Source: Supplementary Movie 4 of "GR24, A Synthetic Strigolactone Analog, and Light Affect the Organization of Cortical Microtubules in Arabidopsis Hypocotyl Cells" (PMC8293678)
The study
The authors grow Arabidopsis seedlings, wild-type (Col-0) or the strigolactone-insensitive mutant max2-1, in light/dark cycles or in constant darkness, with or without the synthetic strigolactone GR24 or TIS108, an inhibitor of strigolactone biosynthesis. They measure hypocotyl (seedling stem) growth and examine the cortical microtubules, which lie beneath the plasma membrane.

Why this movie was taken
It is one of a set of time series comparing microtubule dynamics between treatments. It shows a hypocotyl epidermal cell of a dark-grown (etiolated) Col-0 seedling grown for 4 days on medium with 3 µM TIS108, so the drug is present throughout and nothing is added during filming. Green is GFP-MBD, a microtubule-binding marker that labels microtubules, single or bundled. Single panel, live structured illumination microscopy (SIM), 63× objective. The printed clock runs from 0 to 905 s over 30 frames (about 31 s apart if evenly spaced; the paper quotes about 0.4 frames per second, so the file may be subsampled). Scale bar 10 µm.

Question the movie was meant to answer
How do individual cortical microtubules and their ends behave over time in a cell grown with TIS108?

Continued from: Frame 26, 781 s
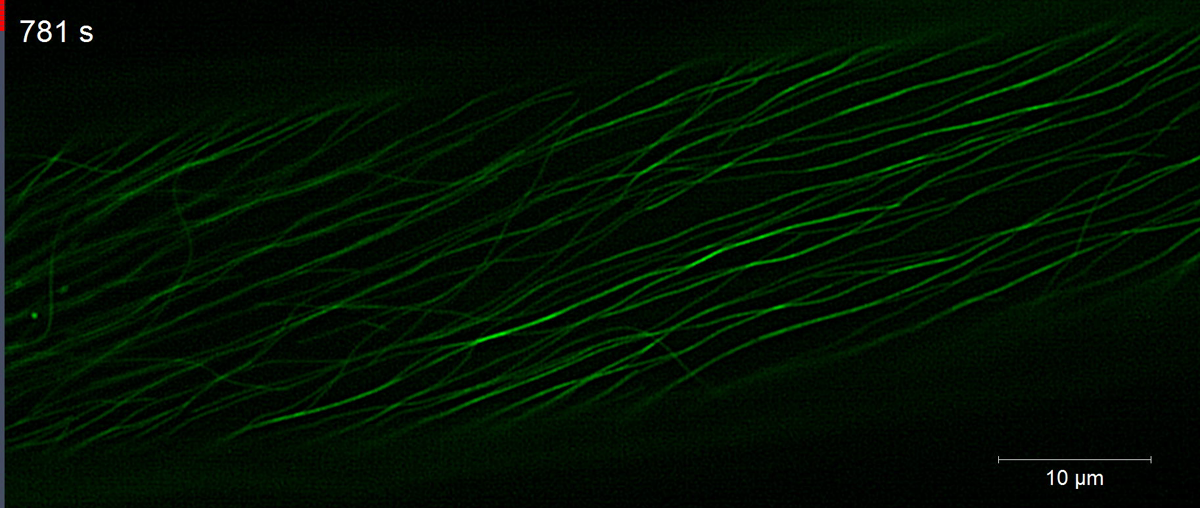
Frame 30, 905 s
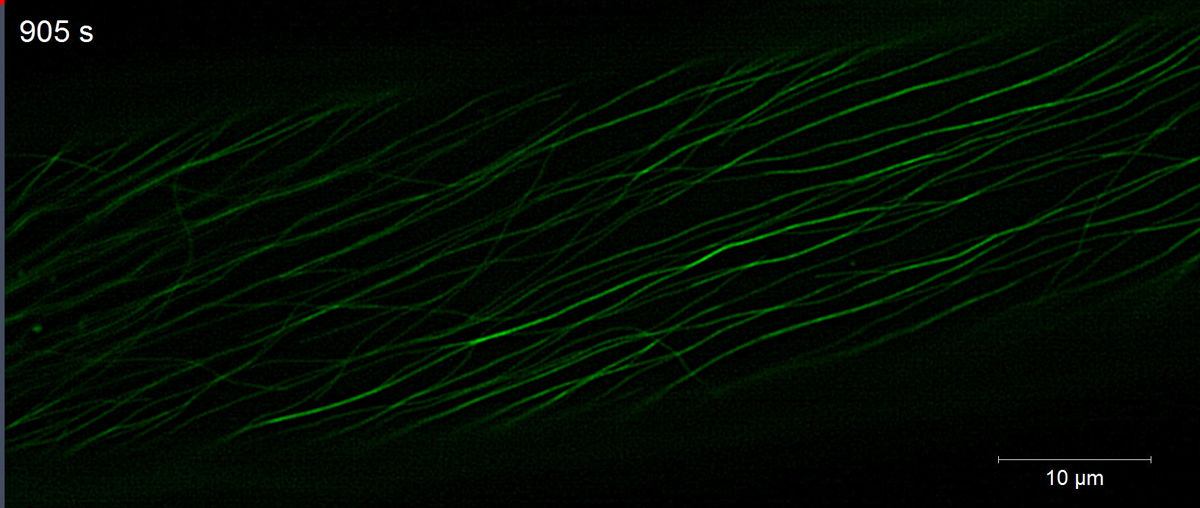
The array ends the movie as it began, aligned overall while single microtubules turn over. An end growing out of the brightest bundle crossed the gap between its neighbours by 812 s, at about 5 µm/min, met the adjacent strand at a shallow angle by 843 s, and by 874 s the strand had brightened farther along. This probably shows zippering, which would recruit new polymer into the alignment. Toward the right end of the cell, another end grew about 2 µm by 843 s and at least 5 µm more by 905 s, along the array.

Above the bright bundle, the step in brightness that had held until 781 s has advanced steadily by nearly 3 µm. On a neighbouring strand the bright segment extended about 1 µm by 843 s, then lost nearly 3 µm by 874 s, leaving a fainter partner, which suits catastrophe of one bundled microtubule. Below the bundle, the steeper microtubule rescued by 781 s collapsed again by 874 s and was regrowing by 905 s.

The steep microtubule near the left edge persisted until 874 s, then disappeared by 905 s, while the curved one farther in remains. This end of the cell has blurred, so a focus shift could contribute, but the microtubule stayed visible through equal blur at 812 s. Rapid loss is therefore plausible. TIS108's effect still needs the controls.

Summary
The cortical array keeps its overall alignment while individual microtubules grow, shrink and are replaced. From other work, it has no central organizer: microtubules mostly branch from older ones, and their dynamic ends and encounters sustain the pattern. Here, steep outliers turned over conspicuously. One collapsed to a short stub by 125 s, was rescued and grew at 6-7 µm/min to 187 s, paused, and vanished by 281 s, its lower end receding slowly throughout. Another branched from a strand by 468 s, reached the bundle below by 531 s and disappeared by 656 s.

In the upper left, one end shortened by 187 s, regrew by 218 s, shortened again by 343 s, and was regrowing at 375-406 s; a transverse microtubule cycled likewise until it was lost by 437 s. Other ends grew between aligned neighbours, and some ran onto them, as by 343 s and by 843 s, probably zippering. Bundles lost brightness in steps but mostly stayed continuous, suggesting that single members depolymerized. The array at 905 s is dimmer but similarly oriented, probably because addition, loss and zippering preserve its alignment.

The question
The movie answers this partly. In this TIS108-grown cell, one end of a microtubule typically grows at about 5-8 µm/min, pauses, shrinks at 10 µm/min or more and is often rescued, while the opposite end, where it can be followed, slowly recedes. Growth shows best at 125-187, 281-343 and 562-625 s, rescue at 125-156, 187-218 and 343-406 s, and collapse at 62-93 and 249-281 s. Plus-end growth of 7.4, plus-end shrinkage of 18.7 and minus-end shrinkage of 1.4 µm/min are reported for wild-type cotyledon cells (PMC5443160), so nothing here is obviously abnormal.

Polarity is inferred, and the roughly 31 s interval hides brief switches and gives only minimum shrinkage rates. One probable branching event was bracketed to 31 s, but severing was never caught, and bundling, dimming and focus shifts obscure many ends. The mock-treated companion movie also shows outliers vanishing within an aligned array. One cell per treatment cannot show whether TIS108 changed any rate.

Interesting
First, several microtubules treadmill. The central steep microtubule's lower end receded at about 1-1.4 µm/min. The lower end of the steep microtubule left of centre withdrew about 4 µm by 375 s, the outer end of the upper-left microtubule more than 2 µm by 593 s, and the left end of the transverse one about 1.6 µm by 406 s. These ends were seen only to shorten or hold, as minus ends should. Rates differ about fivefold between microtubules, possibly through minus-end protection by SPR2. Confidence is high for the recession and moderate for polarity; EB1 and SPR2 markers with faster imaging would test it.

Second, two outliers paused before vanishing, while the curved one on the left persisted from 218 to 905 s. A neighbour swung about 2.5 µm sideways at 218-281 s, so attachment to the membrane may vary too. Selective stabilization could explain the difference, but confidence is low. Lifetimes should be scored against angle and crossings, with and without TIS108 and in katanin mutants.

Third, a punctum probably travelled tens of micrometres along the lower cortex. Organelle transport on actin is plausible, though its identity between frames is uncertain. Organelle and actin markers, plus latrunculin, would test this.

